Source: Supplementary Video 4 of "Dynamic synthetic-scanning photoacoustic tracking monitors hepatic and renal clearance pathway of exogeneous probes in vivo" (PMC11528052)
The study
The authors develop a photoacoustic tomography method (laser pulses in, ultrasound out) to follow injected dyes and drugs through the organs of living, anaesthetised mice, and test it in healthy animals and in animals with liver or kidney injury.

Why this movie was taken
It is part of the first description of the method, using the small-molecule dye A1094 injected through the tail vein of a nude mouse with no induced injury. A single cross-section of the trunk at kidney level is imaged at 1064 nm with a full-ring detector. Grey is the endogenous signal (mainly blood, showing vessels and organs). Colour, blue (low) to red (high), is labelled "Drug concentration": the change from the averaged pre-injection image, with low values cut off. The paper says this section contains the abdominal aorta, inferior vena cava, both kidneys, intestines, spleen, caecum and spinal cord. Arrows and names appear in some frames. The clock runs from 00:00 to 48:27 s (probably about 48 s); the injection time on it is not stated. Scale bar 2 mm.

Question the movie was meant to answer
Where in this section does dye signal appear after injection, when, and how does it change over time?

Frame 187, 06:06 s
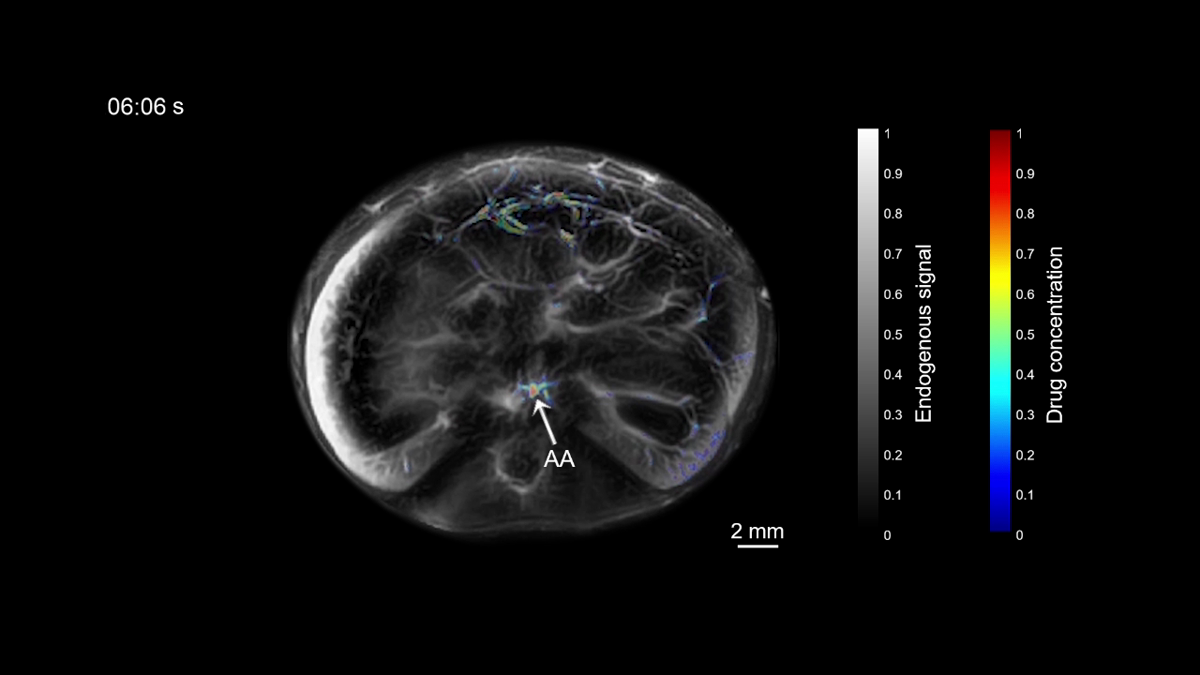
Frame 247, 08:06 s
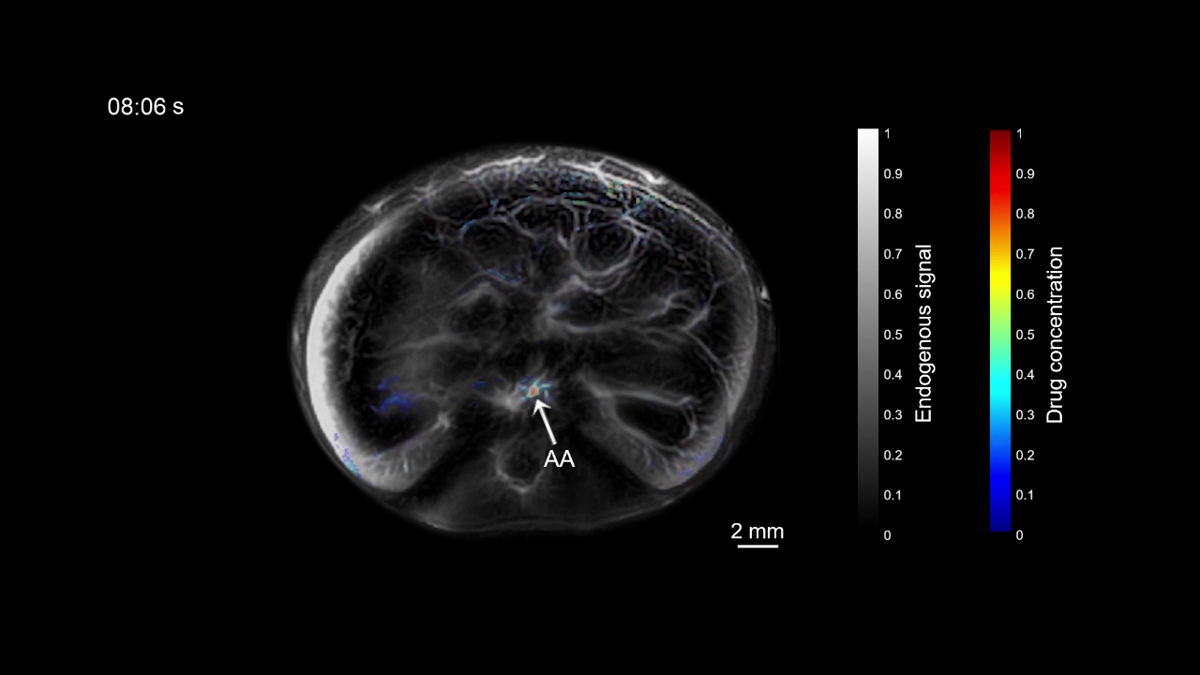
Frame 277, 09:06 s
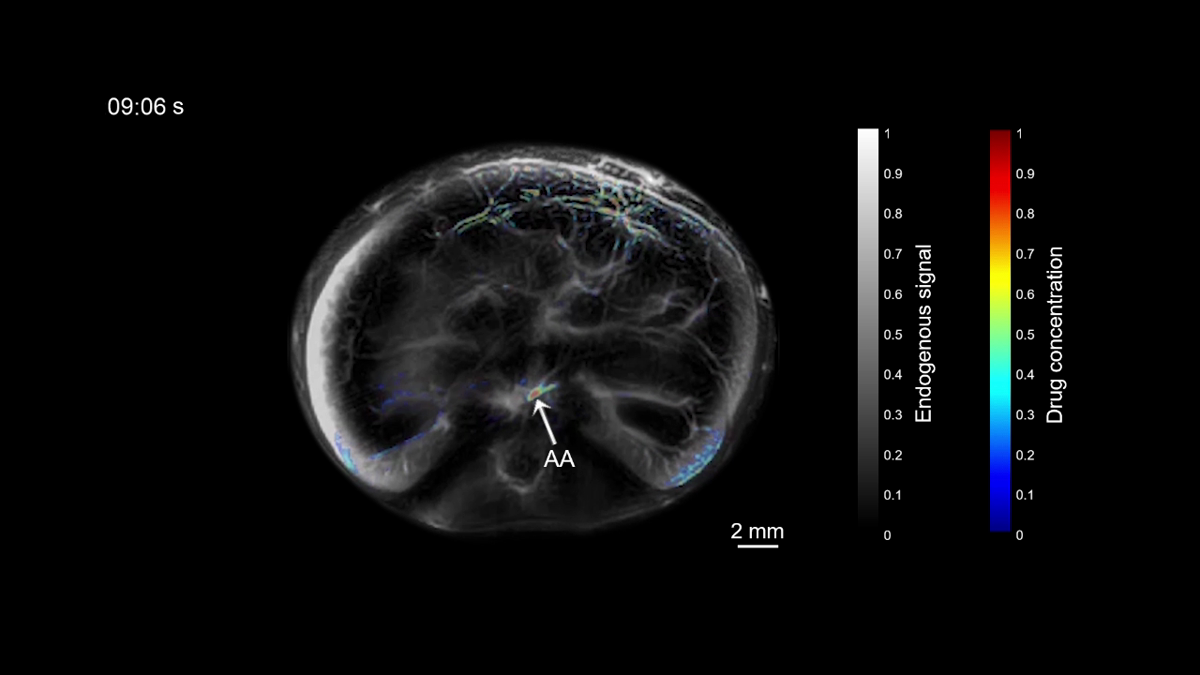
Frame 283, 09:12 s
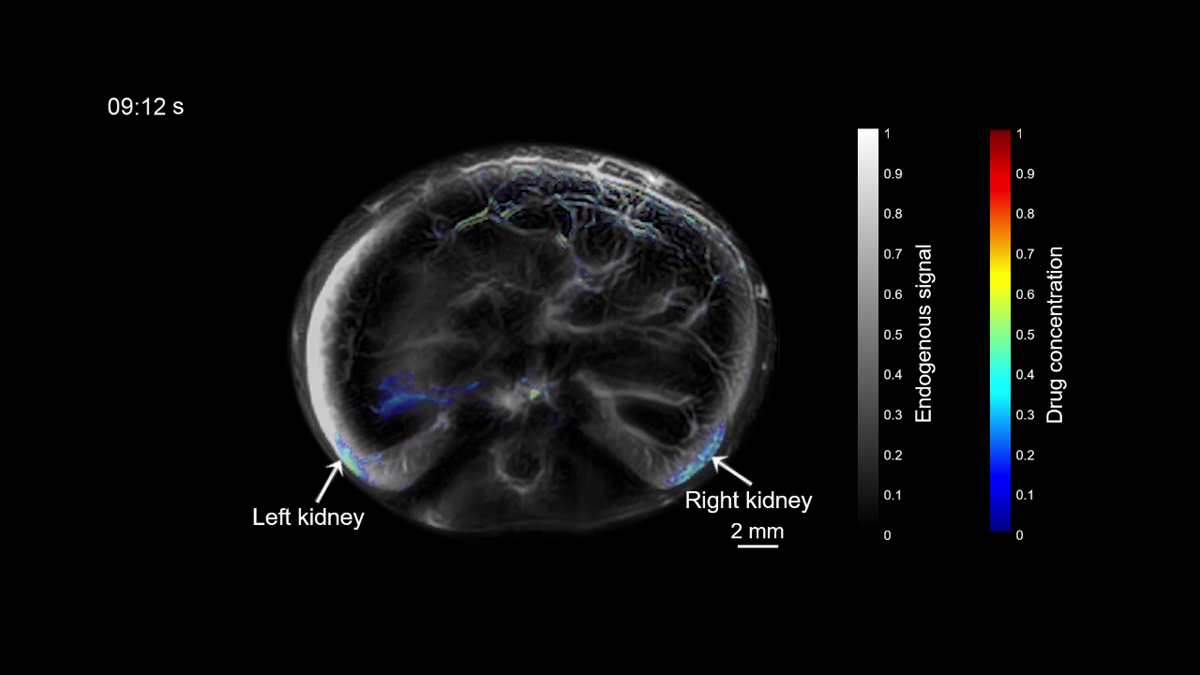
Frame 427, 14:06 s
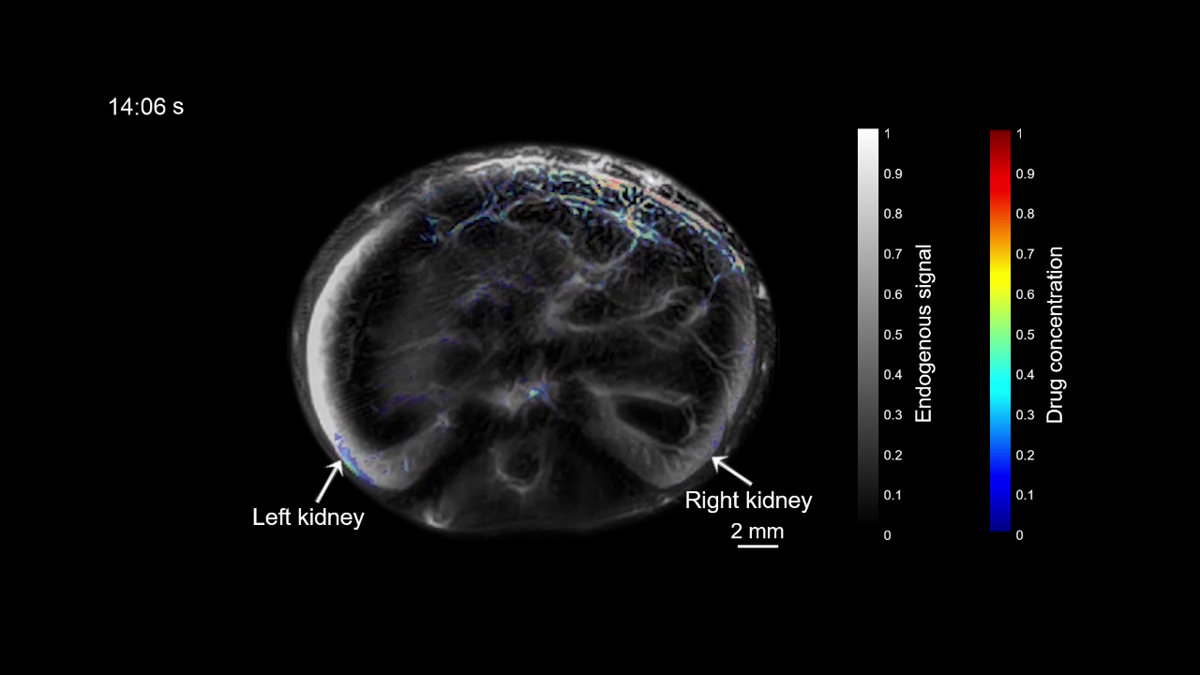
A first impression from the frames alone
The first vessel to carry dye may be the vena cava rather than the labelled aorta. The frames show the labelled vessel as the first strong dye compartment, from about 5.2 s, holding a compact core for about 12 s. It lies on the side of the labelled right kidney and liver relative to its unmarked bright neighbour. The vena cava is normally the right-sided vessel, and dye from a tail vein reaches this level in the vena cava before it passes through the heart. Clear renal rims follow about 3 s later, which would suit passage through heart and lungs. The label could still be right if the section is mirrored, the anatomy is variant, or inflow in the vena cava stayed below the cutoff. If it is wrong, the first timed event is venous inflow and every organ delay measured from it changes meaning.

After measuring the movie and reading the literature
First dyed vessel is more likely the aorta
The first vessel to light up at kidney level looks more like the aorta it is labelled as than the vena cava, but the paper's vessel names and its left and right organ names cannot all be correct for a normal mouse.

The first reader saw that the first vessel to take colour, marked AA, lies on the side of the labelled right kidney, where a mouse should have its vena cava. The observation stands: colour starts at 5.4 s and lasts to about 17.5 s, while the bright neighbour exceeds 10% colour only at 19.4 s.

The decisive tests, oxygenation, flow direction and adjacent sections, cannot be run here. One test came out against my reading: tail-vein dye should cross the cava before the aorta, and no such first pass appears in the vessel named IVC in 0 of 2 movies with this dye.

Timing nevertheless leans to the aorta. If the two vessels were swapped, the neighbour would be the aorta; yet it stays within 0.89-1.09 of baseline while a gut-vessel region and the right-labelled kidney reach 1.9-fold. Uncut grey signal rises in the marked vessel and in that kidney in the same 0.2 s frame, at 4.4 s, with muscle flat and no image shift. Coloured points in this kidney and the gut follow the vessel's first colour by about 0.4-0.6 s. The bright rim at 9-10 s is a later phase. In the liver movie, AA on image right is strongly coloured from 2.6 s and IVC on image left lastingly so from 11.6 s.

Several measurements weaken this. Only 1 of 2 kidneys steps at 4.4 s; the other exceeds 10% colour at 8.6 s. A gut region rises lastingly only at 7.2 s. The right body wall also brightens, and 3-4% of random regions match the step. The liver-level IVC shows brief low colour at 2.6-3.2 s. The neighbour may simply be insensitive, given enhanced grey and a 20% cutoff, and the display correction is imperfect.

What is solid is a labelling conflict. Figure 1i puts IVC, left kidney and spleen on one side and AA and right kidney on the other; in a normal mouse these cannot all be right. I infer, without proof, that the organ sides are wrong, although those names agree among themselves. The paper's order of aorta then kidney would survive; which kidney is meant would not.

I put aorta at about 70%, vena cava 18%, a mixture 12%. The paper already reports aortic perfusion before kidney uptake, and the nearest other study opened, with the same dye, does not address it in the passages read. Low interest.

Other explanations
1. Labelled vessel is the IVC (first reader), about 18%. For: side of right kidney and liver names; expected order after tail-vein injection; main renal rim 3-4 s later; no first pass elsewhere. Against: early signal in 1 of 2 kidneys and in gut points, the flat neighbour, movie 3.
2. Patch mixes aorta with a renal artery or left renal vein, about 12%. For: irregular patch, weaker 1.2-1.3x rise at the junction. Against: compact core stays in place. Not excluded.
3. Left-sided cava or transposed organs: would reconcile the labels; no evidence, thought rare (<2%, within 1 or the main reading).
4. Overlay switched on at a chosen frame: seen in movie 3, where colour appears everywhere at 2.4 s. It cannot be the whole cause, since uncoloured grey rises earlier in both A1094 movies.

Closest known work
Nearest: PMC11528052, the source (opened). Same data, reports AA first and names the IVC; does not mention the label conflict.
PMC12627095 (opened, passages only): 3D-PanoPACT with A1094 at 1064 nm by tail-vein pump; heart peaks about 120 s and iliac artery about 145 s. Same: dye and route, heart before artery. Differs: 120 frames in 10 min, 90 s injection, no AA/IVC order at kidney level in passages read.
Left as new: only the label inconsistency and the missing first pass in the IVC, neither of them a biological finding. Searches found no nearer paper; PMC6469237 (A1094 in glioma) was not opened.

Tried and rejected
Earlier rise in the left neighbour's unthresholded grey: none beyond 5% up to 5.9 s, while the same measure detects the labelled vessel and right kidney. Motion as cause of the 4.4 s step: rejected. A check failed for memory and was replaced by a check. Movie 3 ROIs in a check were misplaced and redone in a check. Movie 6/7 difference maps are dominated by motion and unused. One reference ROI (skin) in a check lay off the body and is ignored. True acquisition time per frame could not be verified.

